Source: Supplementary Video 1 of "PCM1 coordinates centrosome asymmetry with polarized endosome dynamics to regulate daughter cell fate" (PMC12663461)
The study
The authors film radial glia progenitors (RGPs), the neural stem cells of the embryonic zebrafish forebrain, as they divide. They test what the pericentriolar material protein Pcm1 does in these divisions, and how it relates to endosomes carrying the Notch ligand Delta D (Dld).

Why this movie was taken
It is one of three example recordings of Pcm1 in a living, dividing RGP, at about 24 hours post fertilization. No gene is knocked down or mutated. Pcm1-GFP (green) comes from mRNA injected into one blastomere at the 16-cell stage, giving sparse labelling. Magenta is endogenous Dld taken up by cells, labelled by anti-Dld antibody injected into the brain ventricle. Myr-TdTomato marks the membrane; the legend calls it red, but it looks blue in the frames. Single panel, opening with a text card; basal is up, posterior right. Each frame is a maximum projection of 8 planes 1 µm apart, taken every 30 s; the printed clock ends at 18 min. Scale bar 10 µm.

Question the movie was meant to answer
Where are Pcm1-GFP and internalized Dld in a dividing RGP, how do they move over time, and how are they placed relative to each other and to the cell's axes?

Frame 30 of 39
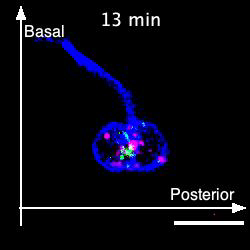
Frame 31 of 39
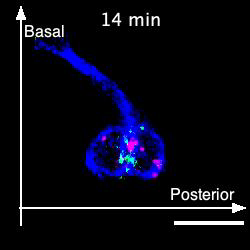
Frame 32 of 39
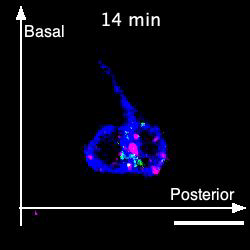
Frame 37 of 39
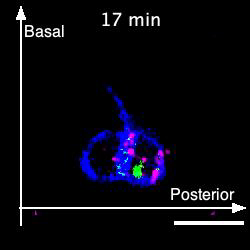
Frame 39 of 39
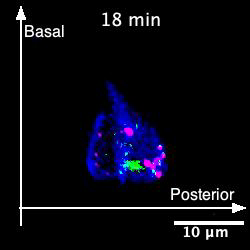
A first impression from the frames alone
A second, small Pcm1 pool lies among Dld endosomes at the posterior cortex only. Seen: from frame 33 fine Pcm1 specks, many overlapping membrane label, recur at the posterior cortex beside or between Dld endosomes. The anterior daughter's far cortex shows no such repeated specks. This pool is separate from the large Pcm1 mass, which lies mostly away from Dld until frame 39. Inference: the minor, non-centrosomal specks could be the Pcm1 that works with Dld endosomes, for example as a transport adaptor, while the bright mass is a store. Chance overlap in a crowded projection remains possible.

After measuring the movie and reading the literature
Pcm1 specks near Delta vesicles in one cell
In one dividing zebrafish brain stem cell, faint dots of the protein Pcm1 lie beside Notch-ligand vesicles at the far edge of the posterior daughter only, but two other filmed cells do not show this closeness, and the paper already reports Pcm1 on posterior vesicles in fixed cells.

The tests that would decide the reading cannot be run here: no centrosome marker in this cell, no simultaneous colours, no full stacks. One test that could be run, whether Pcm1 specks lie near Dld in other cells, came out against it.

What is seen. In one radial glia progenitor, faint Pcm1-GFP specks lie at the far posterior cortex in 7 of 7 frames 33-39, while the far anterior cortex has none in 10 of 10 frames 30-39, although its membrane is as bright (images). Dld has the same imbalance. Specks are nearer Dld than random points in the same cortex (2.6 against 6.8 px), in 6 of 6 frames with measurable specks, and an arc-rotation null agrees. Dld does not simply leak into green.

What counts against a special posterior pool. Earlier, when Dld clusters at the anterior cortex, specks are close to it there too, in 8 of 9 frames. Dld and specks also come apart: frame 29 has much posterior Dld and no specks. In frames 4-18 there is no excess closeness. In Video 3, specks line both daughters and are no nearer Dld than chance (closer in 3 of 12 and 0 of 12 frames); Video 2 also shows no closeness (image). So the pattern holds in 1 of 3 Pcm1-GFP cells, though the other two were chosen as symmetric and anterior-enriched.

What it may mean. The reader called the specks non-centrosomal and the mass a store; neither is tested. In Video 4 the posterior centrosome lies about 0.70-0.86 of the way from cleft to far membrane, similar to the specks and unlike the mass. With the paper's scheme of posterior pericentrosomal plus central-zone Pcm1, the mass could be the central-zone pool and the specks partly pericentrosomal. That is inference from a different cell.

The authors write that channels were scanned in sequence, that an endosome may move 1-2 um in between, and that colocalization is hard to assess live. The gaps measured here are smaller than that.

What the paper already has. Peripheral endogenous Pcm1 puncta appear in Supplementary Fig. 7a, and expansion microscopy puts Pcm1 on most posterior-surrounding Dld endosomes, fewer anterior ones (Fig. 4d), and on Rab5b and Rab11a endosomes (Fig. 5). Only the live separation of specks from the mass, in one cell, is not described.

I commit to the known two-part Pcm1 pattern (about 60%), with a distinct endosome pool at about 10%.

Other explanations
1. A distinct endosome-working adaptor pool, with the bright mass as a store (about 10%). For: closeness in Video 1. Against: closeness absent in Videos 2 and 3; Dld without specks in frame 29; the authors scanned channels one after another, say an endosome may move 1-2 um in between, and conclude colocalization is difficult to assess live. Nothing tests 'store' or 'adaptor'.
2. Shared confinement: both labels sit in the same thin peripheral cytoplasm or around one centrosome (about 25%, overlapping the best explanation). For: the gap shrinks with a membrane-only null; specks line both cortices without favouring Dld in Video 3. Against: the arc-rotation null still gives an excess in Video 1.
3. Artefact: bleed-through, projection, neighbouring cell, display clipping or overexpression (about 5% that the specks are unreal). For: Pcm1-GFP puncta size varies with expression. Against: little green in Dld, specks in 7 of 7 frames, equal membrane brightness.

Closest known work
PMC12663461 (opened, source) is the nearest: same protein, cell type and posterior Dld endosomes, endogenous Pcm1, fixed anaphase cells, expansion resolution. Left as new: only that in one live telophase cell small specks at the far posterior cortex are visibly apart from the mass. PMC11006876 (opened, passages): Notch-carrying Sara endosomes go to the central spindle and are dispatched asymmetrically in zebrafish spinal cord precursors; no Pcm1 in the passages read. PMC9998092, PMC10901237, PMC3595297 (search abstracts only, not opened): PCM1 granules around centrosomes or dispersed; no Dld endosomes in the abstracts shown.

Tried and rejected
Anterior pool missed by the reader: none in 10 of 10 frames 30-39. Dld bleed-through: not the main source. First crosstalk count for other movies used boxes that included white lettering and was discarded. Speck-Dld closeness in Videos 2 and 3: tested, not found; automatic outlines there vary between frames, and white overlap pixels are not counted as Dld in any movie. Telophase anterior-daughter arc test: no specks to test. Co-tracking not attempted: 30 s sampling and sequential channels make it uninformative. Videos 5-10 were not opened because they carry no Pcm1-GFP.

